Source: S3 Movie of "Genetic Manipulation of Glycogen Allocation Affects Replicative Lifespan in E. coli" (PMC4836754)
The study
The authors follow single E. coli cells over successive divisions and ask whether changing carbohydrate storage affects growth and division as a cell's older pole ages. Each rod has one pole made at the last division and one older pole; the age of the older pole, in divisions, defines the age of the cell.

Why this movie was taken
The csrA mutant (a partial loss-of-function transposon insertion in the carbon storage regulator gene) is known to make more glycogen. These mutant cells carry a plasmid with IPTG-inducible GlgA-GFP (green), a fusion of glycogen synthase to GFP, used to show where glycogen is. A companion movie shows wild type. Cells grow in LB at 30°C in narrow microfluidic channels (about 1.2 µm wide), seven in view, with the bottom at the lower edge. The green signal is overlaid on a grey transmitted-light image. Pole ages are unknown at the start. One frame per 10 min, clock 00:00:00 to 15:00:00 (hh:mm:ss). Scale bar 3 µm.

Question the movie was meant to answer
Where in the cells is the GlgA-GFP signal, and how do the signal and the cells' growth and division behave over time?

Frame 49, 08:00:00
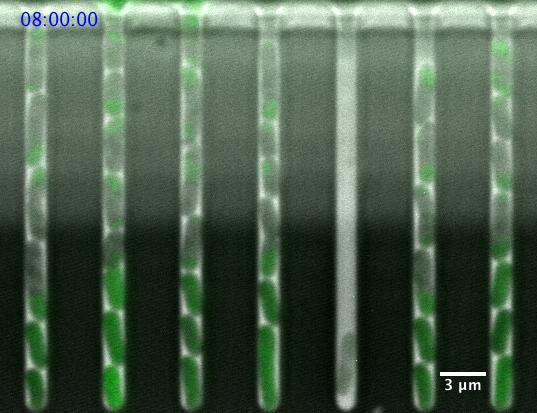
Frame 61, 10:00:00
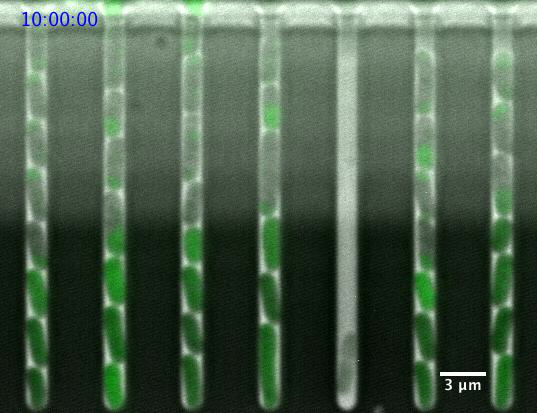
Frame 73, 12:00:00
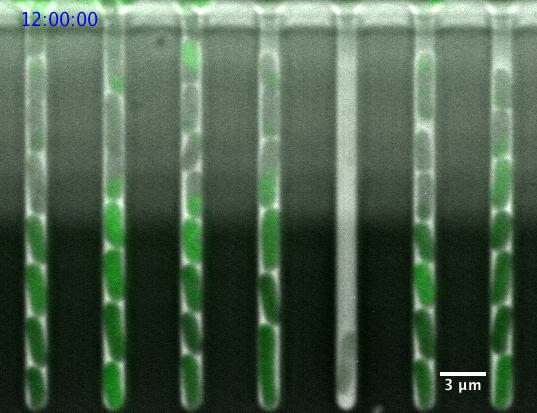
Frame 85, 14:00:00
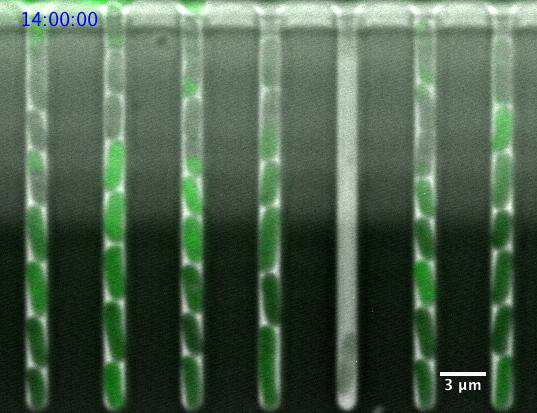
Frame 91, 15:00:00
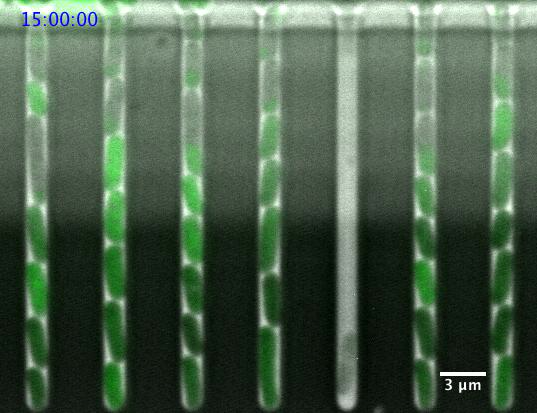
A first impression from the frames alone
The septum forms at the edge of the GlgA-GFP mass, so the stalled daughter may lack a complete chromosome. Seen: in the first channel a cell of nearly 7 µm splits into a nearly clear cell of about 4.8 µm and a filled one of about 2.1 µm, with the septum at the edge of the mass. That is neither the middle of the cell nor the middle of its clear part. Growth falls sharply at such divisions in other files. Known: Min and nucleoid occlusion normally place the septum between nucleoids, and polar bodies can exclude DNA. Inference: a mass that keeps the nucleoid out leaves a DNA-free zone where the septum can close, making a minicell-like daughter. Loss or cutting of the chromosome would explain arrest at division better than gradual poisoning. Movement of the growing machinery into the clear part remains an alternative.

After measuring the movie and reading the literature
Last division cuts off a glycogen-filled, DNA-poor end
In these mutant bacteria the last division of an old-pole cell usually closes near the cell's middle, just where the growing glycogen mass has by then arrived, and walls off a daughter that, as the source paper already reports, has lost its chromosome.

The test the claim most needs came out against it. By the first reader's own criterion, septa should lie closer to the mass edge than to mid-cell; of 26 terminal divisions in six channels, 11 do, 12 do the opposite and 3 tie (0.21 versus 0.31 µm, p=0.41). At the previous division of the same lineages the septum is nearer mid-cell in 21 of 21, and 1.45 µm from the mass edge. Three needed tests cannot be run on these movies: FtsZ position before constriction, DNA and glycogen in the same cell, and blind scoring.

What is seen is simpler. A glycogen mass grows from the old pole while the cell keeps dividing near its middle. It covers 29% of the cell at the previous division and 43% at the last, so the last septum closes where the mass has arrived. The named cell is real, 7.1 µm into 2.3 filled and 4.8 clear, with the septum at the edge and 1.25 µm off-centre, but it is atypical, the filled daughter is the outer one, and its arrest is not recorded.

Some influence of the mass remains possible. The last septum averages 0.46 of mother length from the old pole, 6 of 26 are clearly off-centre yet on the edge, and mass extent 40 min earlier goes with septum position at fixed length (partial r about 0.69). The edge match is partly circular because a closing septum confines GFP, the six were picked afterwards, and in the Hns-GFP movie septa lie nearer mid-cell (0.30 µm) than the DNA-free edge (0.46 µm).

The DNA half holds. In 22 of 23 last divisions in the Hns-GFP movie the old-pole daughter has under half its sibling's signal (median 14%), and the Hns-free zone spreads toward the septum position before closure. Three of 23 have higher ratios, so a trapped or cut chromosome is possible in a minority. That glycogen excludes the DNA, and that DNA loss causes arrest, are not tested here.

The source paper already states chromosome loss and proposes exclusion in its abstract, plots it in Fig 4, supports it by Hoechst and compares it with minicells. No statement on septum position was found, but S5 Fig, the axial GlgA-GFP profile, was not opened. The nearest other paper opened, PMC12706056, links old-pole glycogen, displaced nucleoids and off-centre division in starved wild type, with the larger daughter on the glycogen side. Only a small old-pole shift of the last septum in csrA is left as possibly new.

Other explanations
1. Septum placed by the mass edge as a rule. FOR: last-division match (0.21 µm), partly circular. AGAINST: 12 of 26 nearer mid-cell versus 11 nearer the edge; 21 of 21 previous divisions nearer mid-cell. Likelihood 0.05.
2. Pure mid-cell placement, edge match coincidental. FOR: 0.31 µm off at last and 0.30 µm off at previous divisions; S5 0.30 µm. AGAINST: 6 of 26 off-centre cells on the edge, mean shift p=0.0009, partial r 0.69. The six were picked afterwards and hand reading could bias them. Likelihood 0.25.
3. Middle of the clear part. AGAINST: 1.53 µm off in 26; 0.89 µm off in 21, though 2 of those 21 were nearer it than mid-cell. Likelihood 0.02.
4. GFP fills up to an already closing septum. FOR: it must sharpen the match at closure. AGAINST as a full account: on average the mass already covers about 60-75% of the distance 60-40 min before. Contributes.
5. Septum cuts or traps the chromosome. FOR: 3 of 23 S5 divisions have ratios 0.36, 0.40 and 0.57, and in those the zone was still short of the septum 10 min before. AGAINST: the other 20. Possible for a minority, 0.1.
6. Gradual poisoning without DNA loss. AGAINST: Hns-GFP (S5, Fig 4), Hoechst (S9 Fig). It may add to slowing; not tested.

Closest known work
Nearest: PMC4836754 (source, opened): same mutant, chromosome-less last daughter, proposed glycogen exclusion, minicell comparison. No statement on septum position found.
PMC12706056 (EMBO J 2025, passages opened): starving wild-type E. coli; old-pole glycogen displaces the nucleoid, constriction position correlates with nucleoid position (rho 0.89, Fig 5A), MinD still oscillates, nucleoid occlusion proposed. Same geometry. Differs in condition and direction: there the glycogen-rich daughter tends to be larger, here the terminal filled daughter averages 0.46 of mother length.
Seen only as search abstracts, leads only: PMC3636022 (polar aggregates and nucleoid crowding), PMC3956765 (FtsZ placement without nucleoids), PMC5345879 (FtsK pumping in asymmetric divisions).
Left as new: only a small old-pole shift of the last septum in csrA and its link to mass extent.

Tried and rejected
Automatic back-tracing of the previous septum ran on to the brightness step at the mass edge; previous divisions were read from enlarged strips. One terminal division was scored at frame 82, not 79, since earlier peaks followed the mass edge rather than a pinch. Channel 7 events at frames 46 and 68 were left out (unclear edge or outer boundary). In the first Hns strips column centres were off and were corrected. The Hns-free edge at closure overshoots the septum (1.14) because of the DNA gap around it, so distance to that edge is a weak test. One S5 zone value (channel 3, frame 66, 60 min before) is plainly wrong (89 px); medians were used. A test of mass extent at closure as predictor (r 0.97) was set aside as circular. Previous-division regression loads on both half-length (0.69) and mass (0.45). Wild-type septa were not measured.

